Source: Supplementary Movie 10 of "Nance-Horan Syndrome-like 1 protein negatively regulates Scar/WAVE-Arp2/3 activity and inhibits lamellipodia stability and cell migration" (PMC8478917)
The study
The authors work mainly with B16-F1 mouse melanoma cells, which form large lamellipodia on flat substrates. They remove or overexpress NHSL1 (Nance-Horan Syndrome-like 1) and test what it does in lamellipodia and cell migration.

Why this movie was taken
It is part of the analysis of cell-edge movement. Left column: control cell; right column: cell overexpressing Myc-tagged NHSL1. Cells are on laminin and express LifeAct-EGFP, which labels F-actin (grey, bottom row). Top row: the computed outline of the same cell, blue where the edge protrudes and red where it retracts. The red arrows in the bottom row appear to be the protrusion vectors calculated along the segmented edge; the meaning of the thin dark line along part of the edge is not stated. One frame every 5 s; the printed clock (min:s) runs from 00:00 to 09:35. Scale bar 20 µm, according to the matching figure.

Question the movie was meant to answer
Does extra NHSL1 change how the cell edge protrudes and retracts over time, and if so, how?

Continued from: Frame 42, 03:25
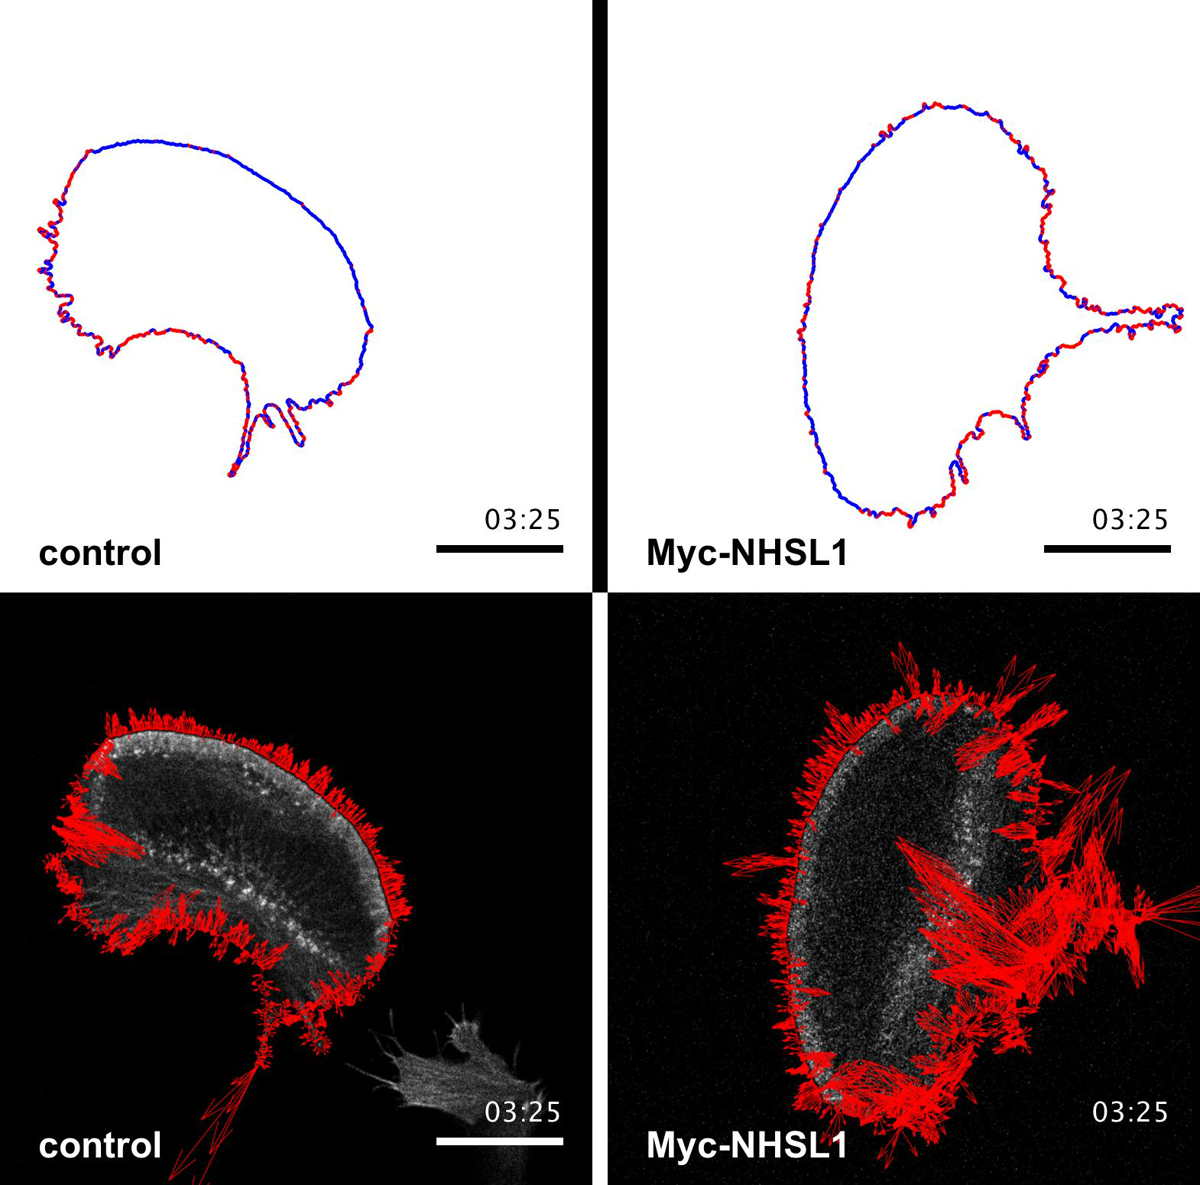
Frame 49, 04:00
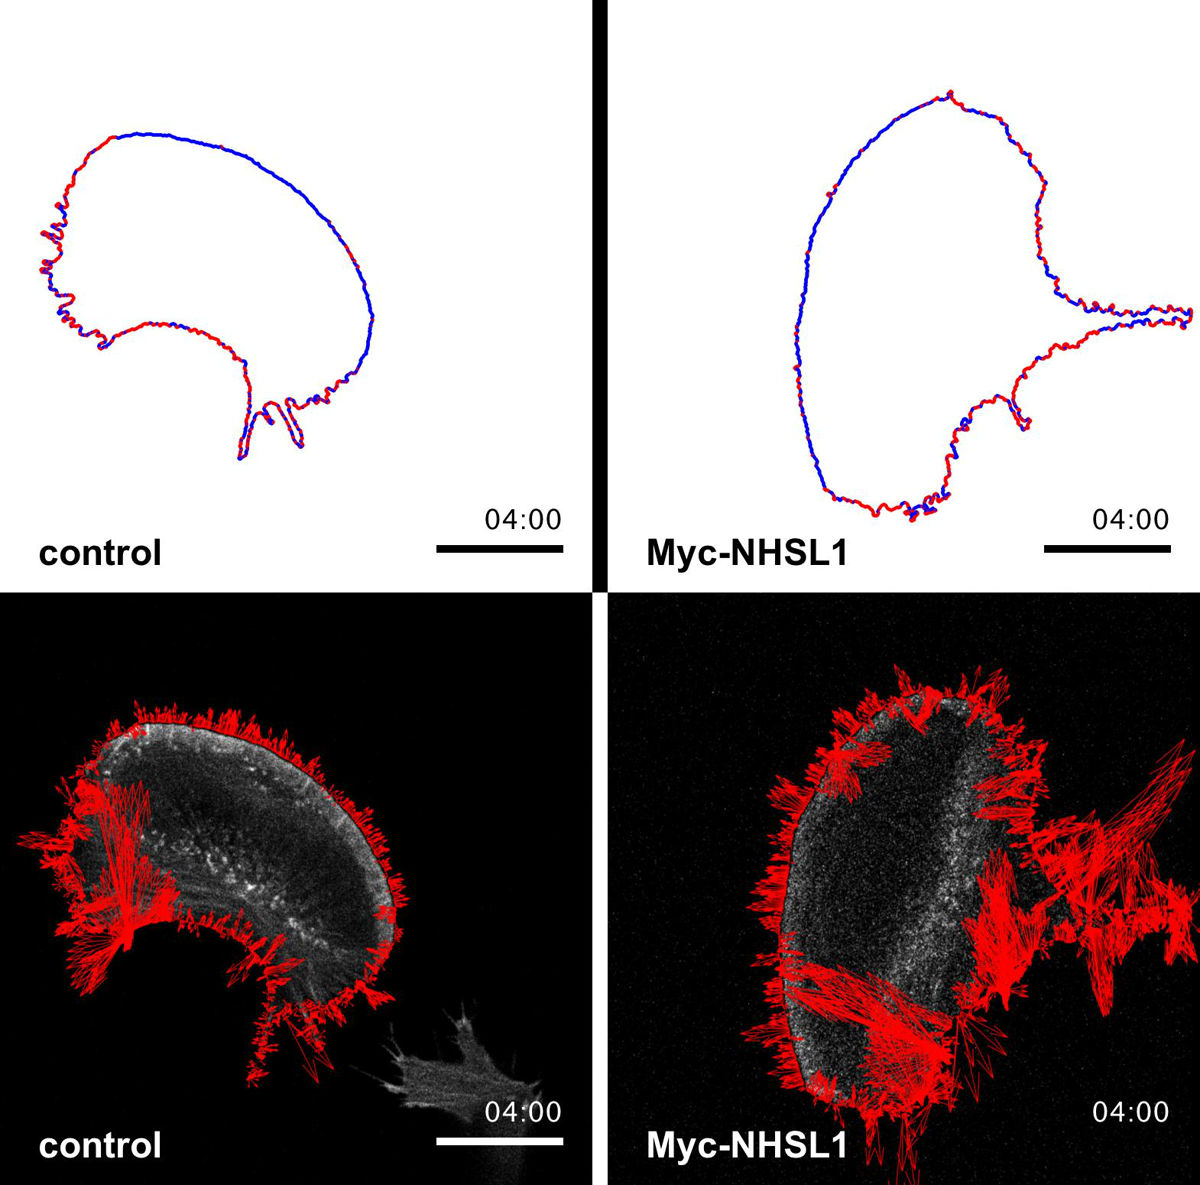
Both cells continue steady crawling, with front and rear moving together. Over 35 s the control crest and forward flank gain about 0.8–1.3 µm and the Myc-NHSL1 front about 0.8–1.1 µm, so extra NHSL1 still shows no clear effect on speed. Both fronts score as mostly unbroken protrusion by 04:00, including the overexpressor's, consistent with actin assembly keeping a lead over retrograde flow.

The control crest advances beside a shoulder that draws in by another 0.5–1 µm without its F-actin band, supporting gradual restriction of protrusion to the other part of the front. Its concave rear follows by about 1 µm, probably with myosin's help. Its tether is traced about 3 µm shorter at 04:00, perhaps an adhesion slipping, but a brief shortening at 03:35 had reversed, so release is unproven.

The Myc-NHSL1 cell begins to withdraw its lower end. From about 03:40 that end is flattened instead of rounded, with short spikes that are probably retraction fibres, and the lower rear edge pulls forward by up to 3.5 µm. The pointed corner beside it now trails as a thin spike whose tip has shifted about 2 µm, as if its adhesion were beginning to slip. The tail loses about 6 µm at 03:35 and regains it by 03:40, again suggesting intermittent detection.

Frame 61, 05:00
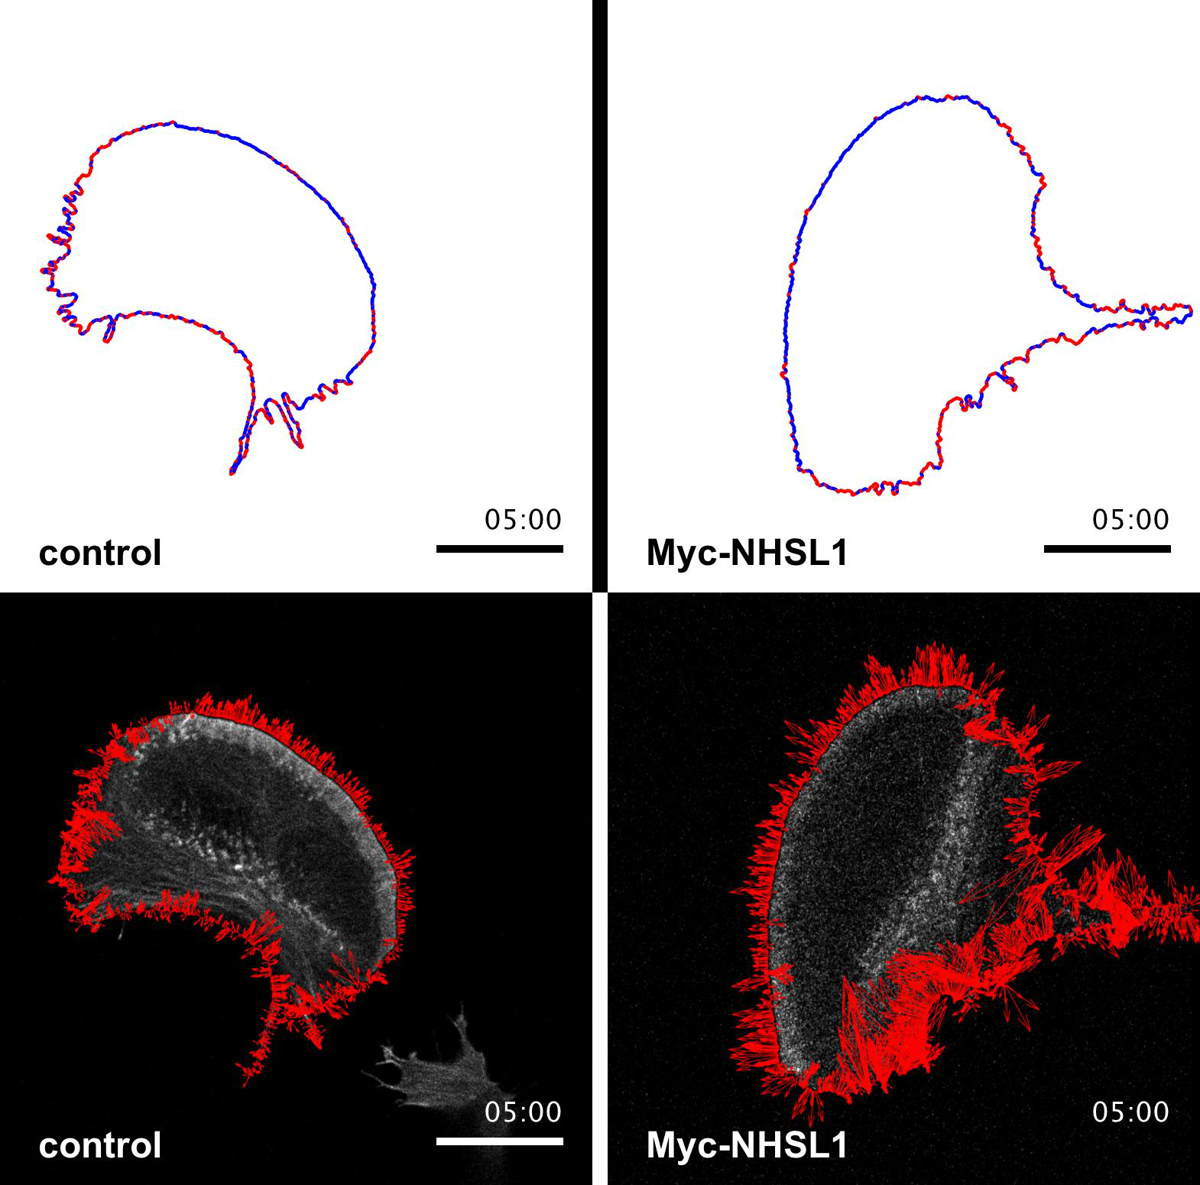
The Myc-NHSL1 cell releases a rear corner and withdraws its lower end while its front advances. The spike trailing from its lower rear edge, present as a corner since the start, stands at 04:05, is about 3 µm shorter at 04:10 and is gone by about 04:20, leaving only small spikes. Loss within some 15 s suits an adhesion giving way under tension better than slow disassembly. The rear edge it had held pulls forward by up to about 5 µm, and the lower end draws in by about 4 µm, ending flatter and shorter. Contraction and adhesion loss, neither labelled, probably shift the cell's weight toward its advancing front.

Over this minute the Myc-NHSL1 front and the control crest and forward flank all gain about 1.6–2.1 µm, mostly as long protruding stretches. One pair of cells therefore still shows no slowing with extra NHSL1, and its front can push coherently.

The control's concave rear follows by just over 1 µm and its shoulder draws in by about 0.7 µm, so its advance turns toward the forward flank. A short retraction fibre stands out at one rear corner, probably membrane left attached to laminin. The main tether regains its traced length, so its shortening at 04:00 was not release. The Myc-NHSL1 tail still reaches the field's border.

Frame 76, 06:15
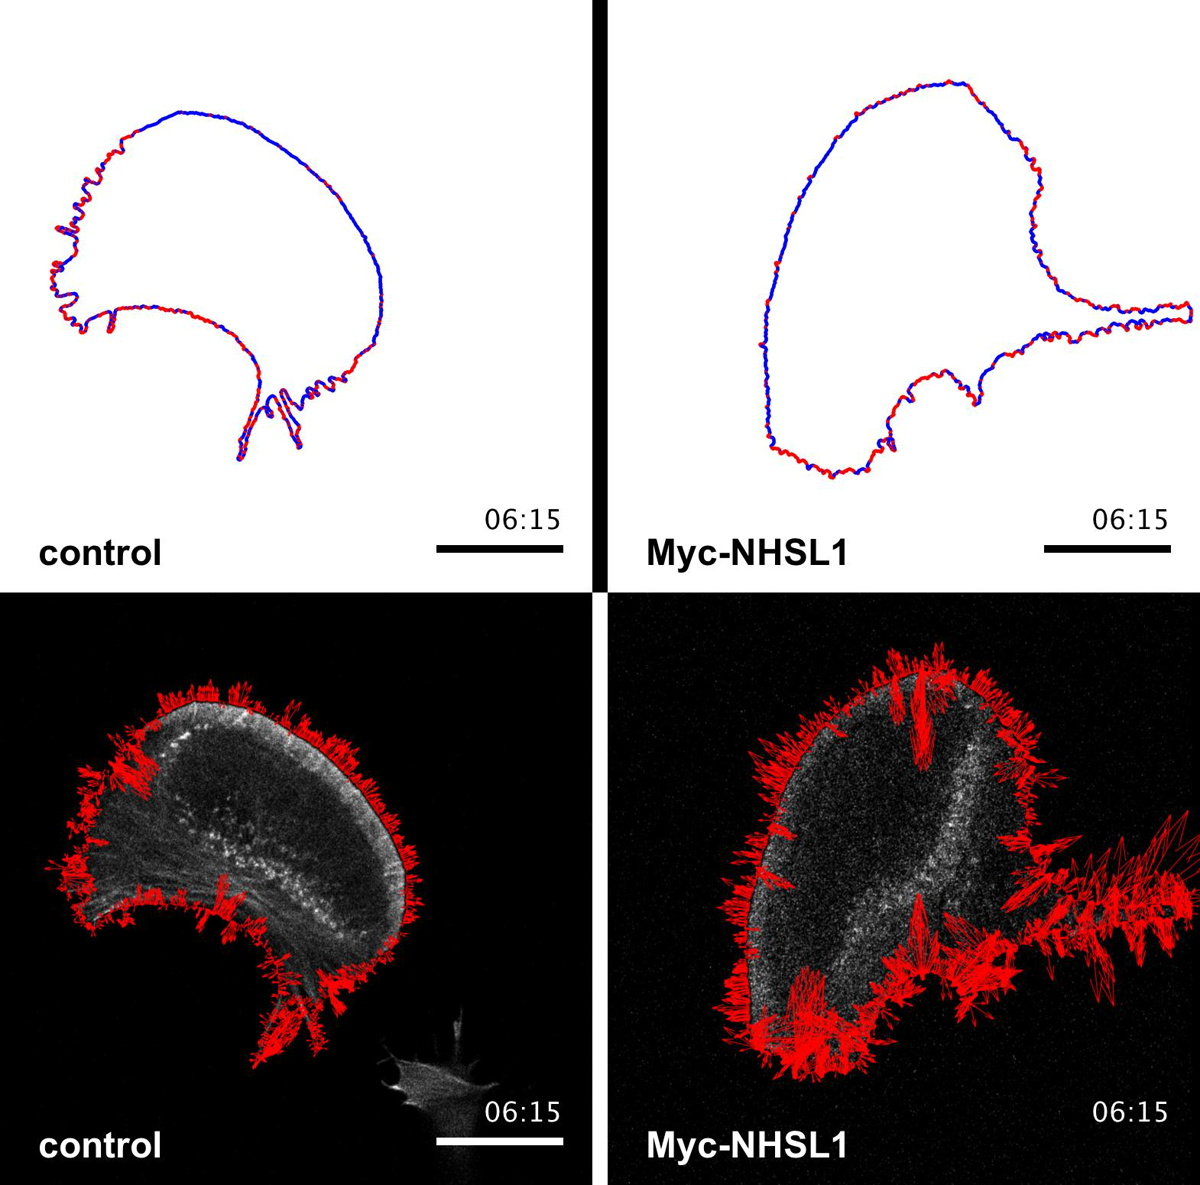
The Myc-NHSL1 cell now couples slightly faster front advance to strong rear retraction. Over 75 s its front gains about 2.2–3.1 µm, fastest on its lower half, against about 1.7–2.5 µm for the control crest and forward flank. Extra NHSL1 therefore does not slow this cell, and may coincide with stronger advance, though the ranges overlap and one pair cannot establish an effect. Both fronts move gradually and score mostly as protruding, and both keep their lamellipodial F-actin bands.

The overexpressor's lower rear edge moves forward by as much as 7–8 µm, progressively and not in one snap. It forms a concave arc beside a point that stays put from about 05:40. That shape suggests a contractile edge held by a remaining adhesion. The lower end keeps narrowing, and the tail still reaches the field's border.

The control's shoulder draws in by about 1.5–2 µm, leaving short spikes, probably retraction fibres. With that side retracting and the opposite flank advancing, the cell turns: its path has swung toward the advancing flank since the start. The Myc-NHSL1 cell turns likewise, away from its withdrawing lower end. The control's concave rear follows by about 1 µm. Its tether tracing flickers by 2–3 µm around a tip shifted about 1 µm, so release is unproven.

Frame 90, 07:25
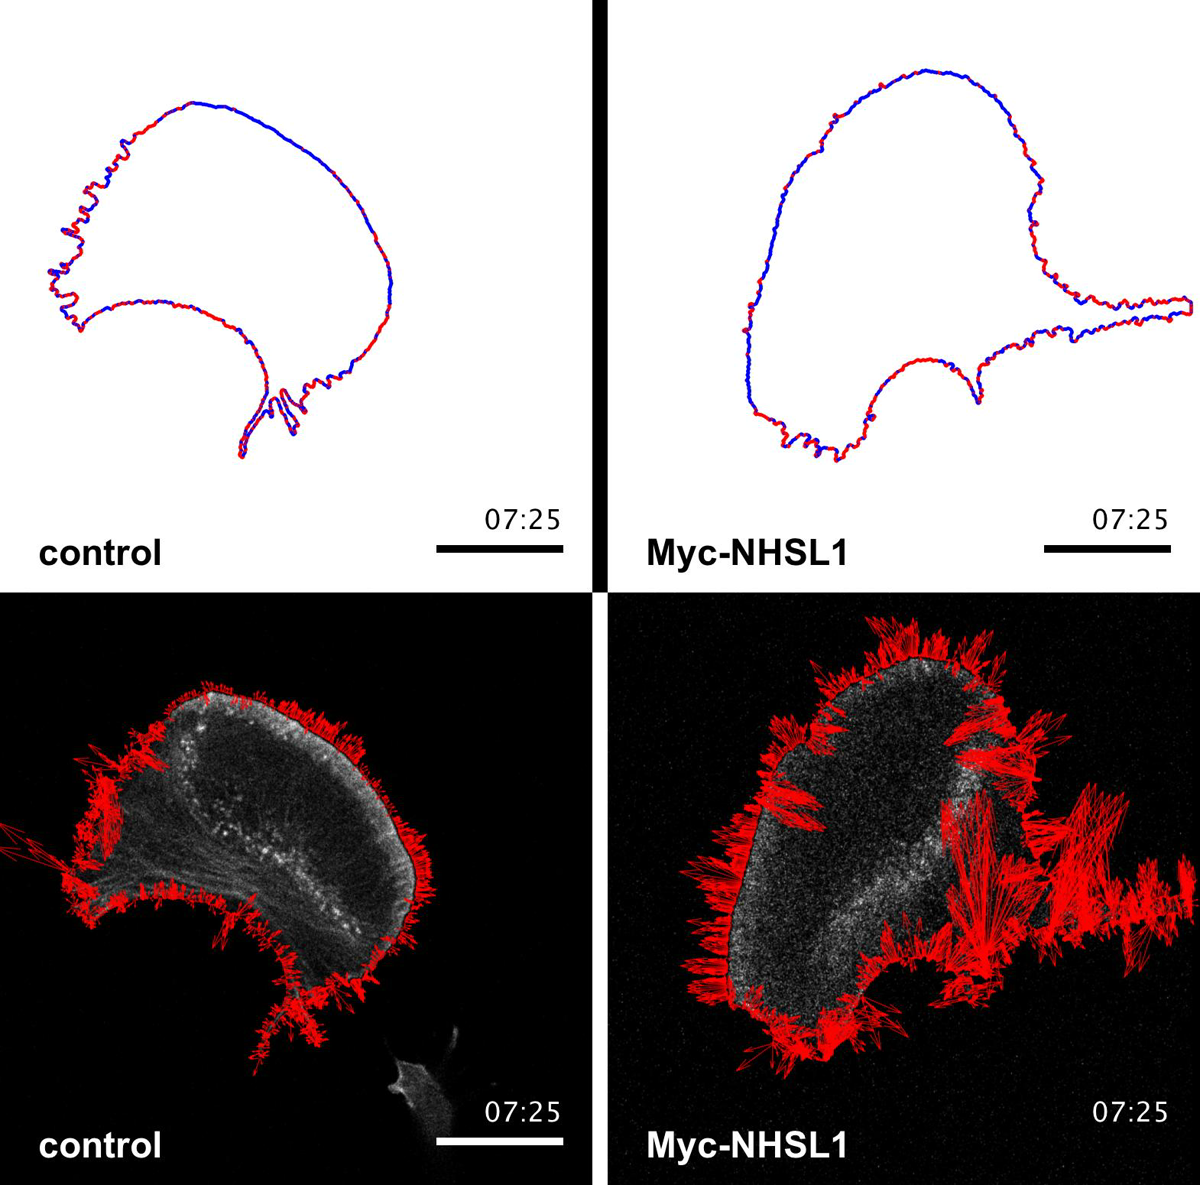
The Myc-NHSL1 cell keeps its front advancing while its rear tightens behind it. Over 70 s its travel-facing edge gains roughly 2–2.7 µm and its upper end about 1.7 µm, against 1.6–2 µm for the control crest and forward flank. This modest lead has now lasted two intervals, but it still comes from one pair. The overexpressor's front scores as long, coherent protrusion. At 07:25, one upper stretch lags as a shallow dent of about 1 µm, and the dense F-actin band is fainter there than on either side. That would fit locally weaker actin assembly, though the dent is new.

Its scalloped lower rear smooths into one clean arc by about 06:50, while the pointed corner stays fixed. This supports a contractile edge pulling between remaining adhesions. The lower end draws in another 3 µm or so and grows short spikes, probably retraction fibres.

The control cell confines its F-actin band further to the crest and forward flank: puncta line the retracting shoulder, and rear bundles run parallel to the concave edge, probably bearing contractile tension. The tip of its main tether moves in by about 2 µm while the neighbouring fibre's tip shifts by under 1 µm, so the main tether's adhesion is probably slipping.

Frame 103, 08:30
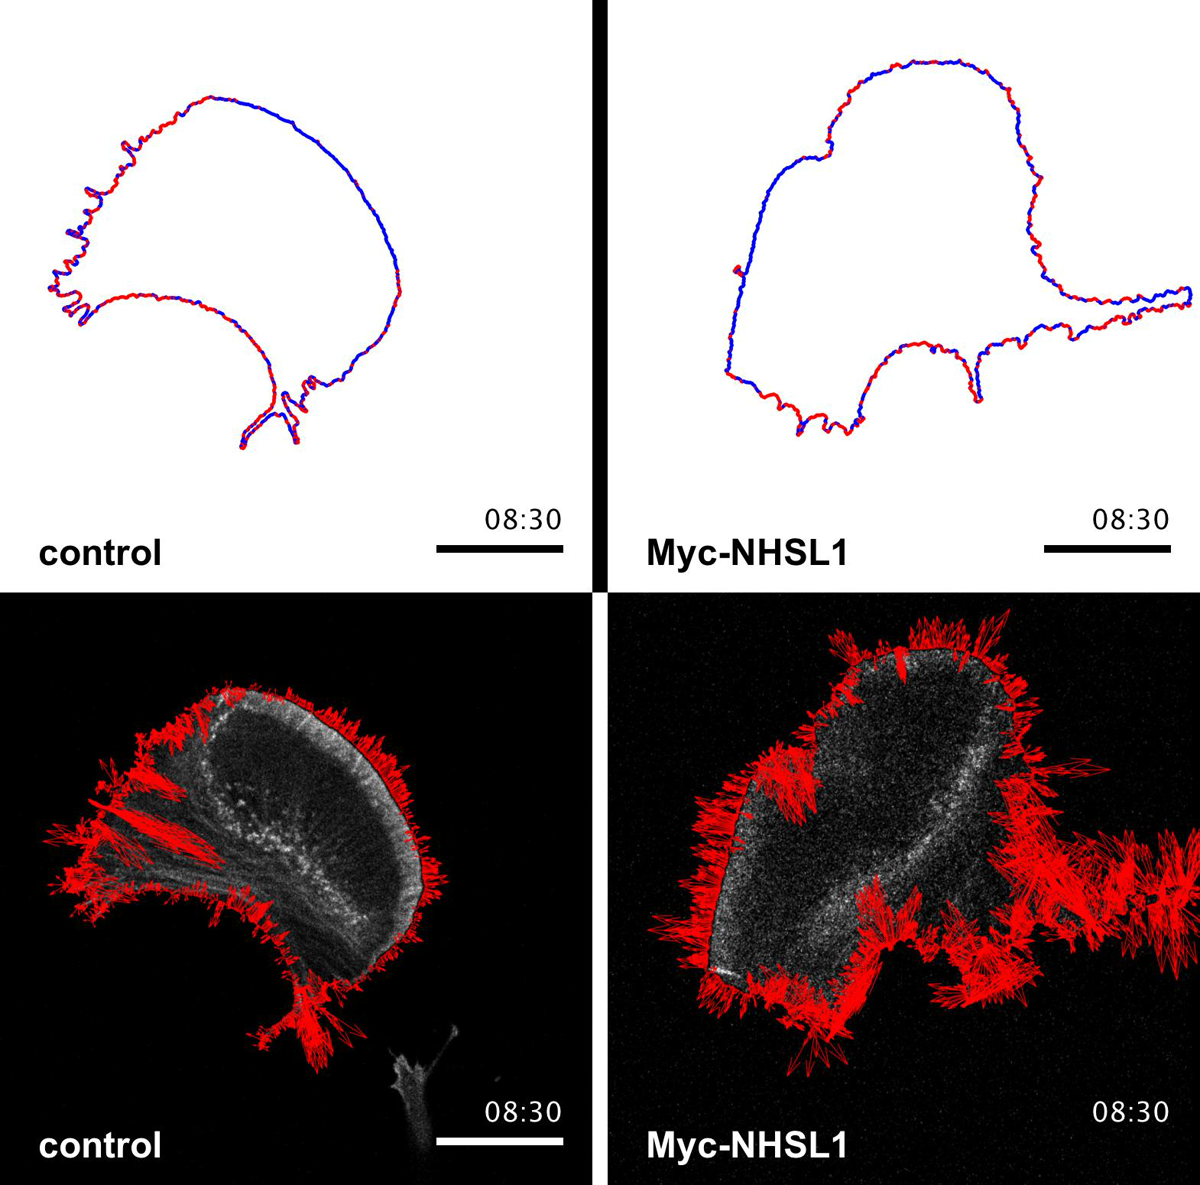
The Myc-NHSL1 cell splits its front into two advancing lobes because one stretch of edge stops moving with its neighbours. The upper dent of 07:25 persists and deepens from about 1 to nearly 4 µm. Its base stays put or slips back about 0.5 µm, while the edge below gains roughly 2.5–3 µm and the top about 2 µm. The dense F-actin band is missing around the notch, with diffuse actin behind it, but persists along both lobes. Actin assembly is therefore probably weaker there, although faster retrograde flow is not excluded. Extra NHSL1 does not give this cell a uniformly steady front, although the lower lobe still scores as almost unbroken protrusion.

Its lower end draws in another 4 µm and its rear arc tightens by about 2 µm, leaving the fixed corner as a thin spike. From about 08:10, a bright F-actin streak persists at the lower front corner, possibly a bundle where the protruding and retracting edges meet.

The control crest and forward flank stay smooth and gain about 1.5–2 µm. Its shoulder draws in by about 1–2 µm between spikes, also without an F-actin band, and its rear follows by about 1 µm. Its main tether stays attached but its tip slides in by about another 1 µm.

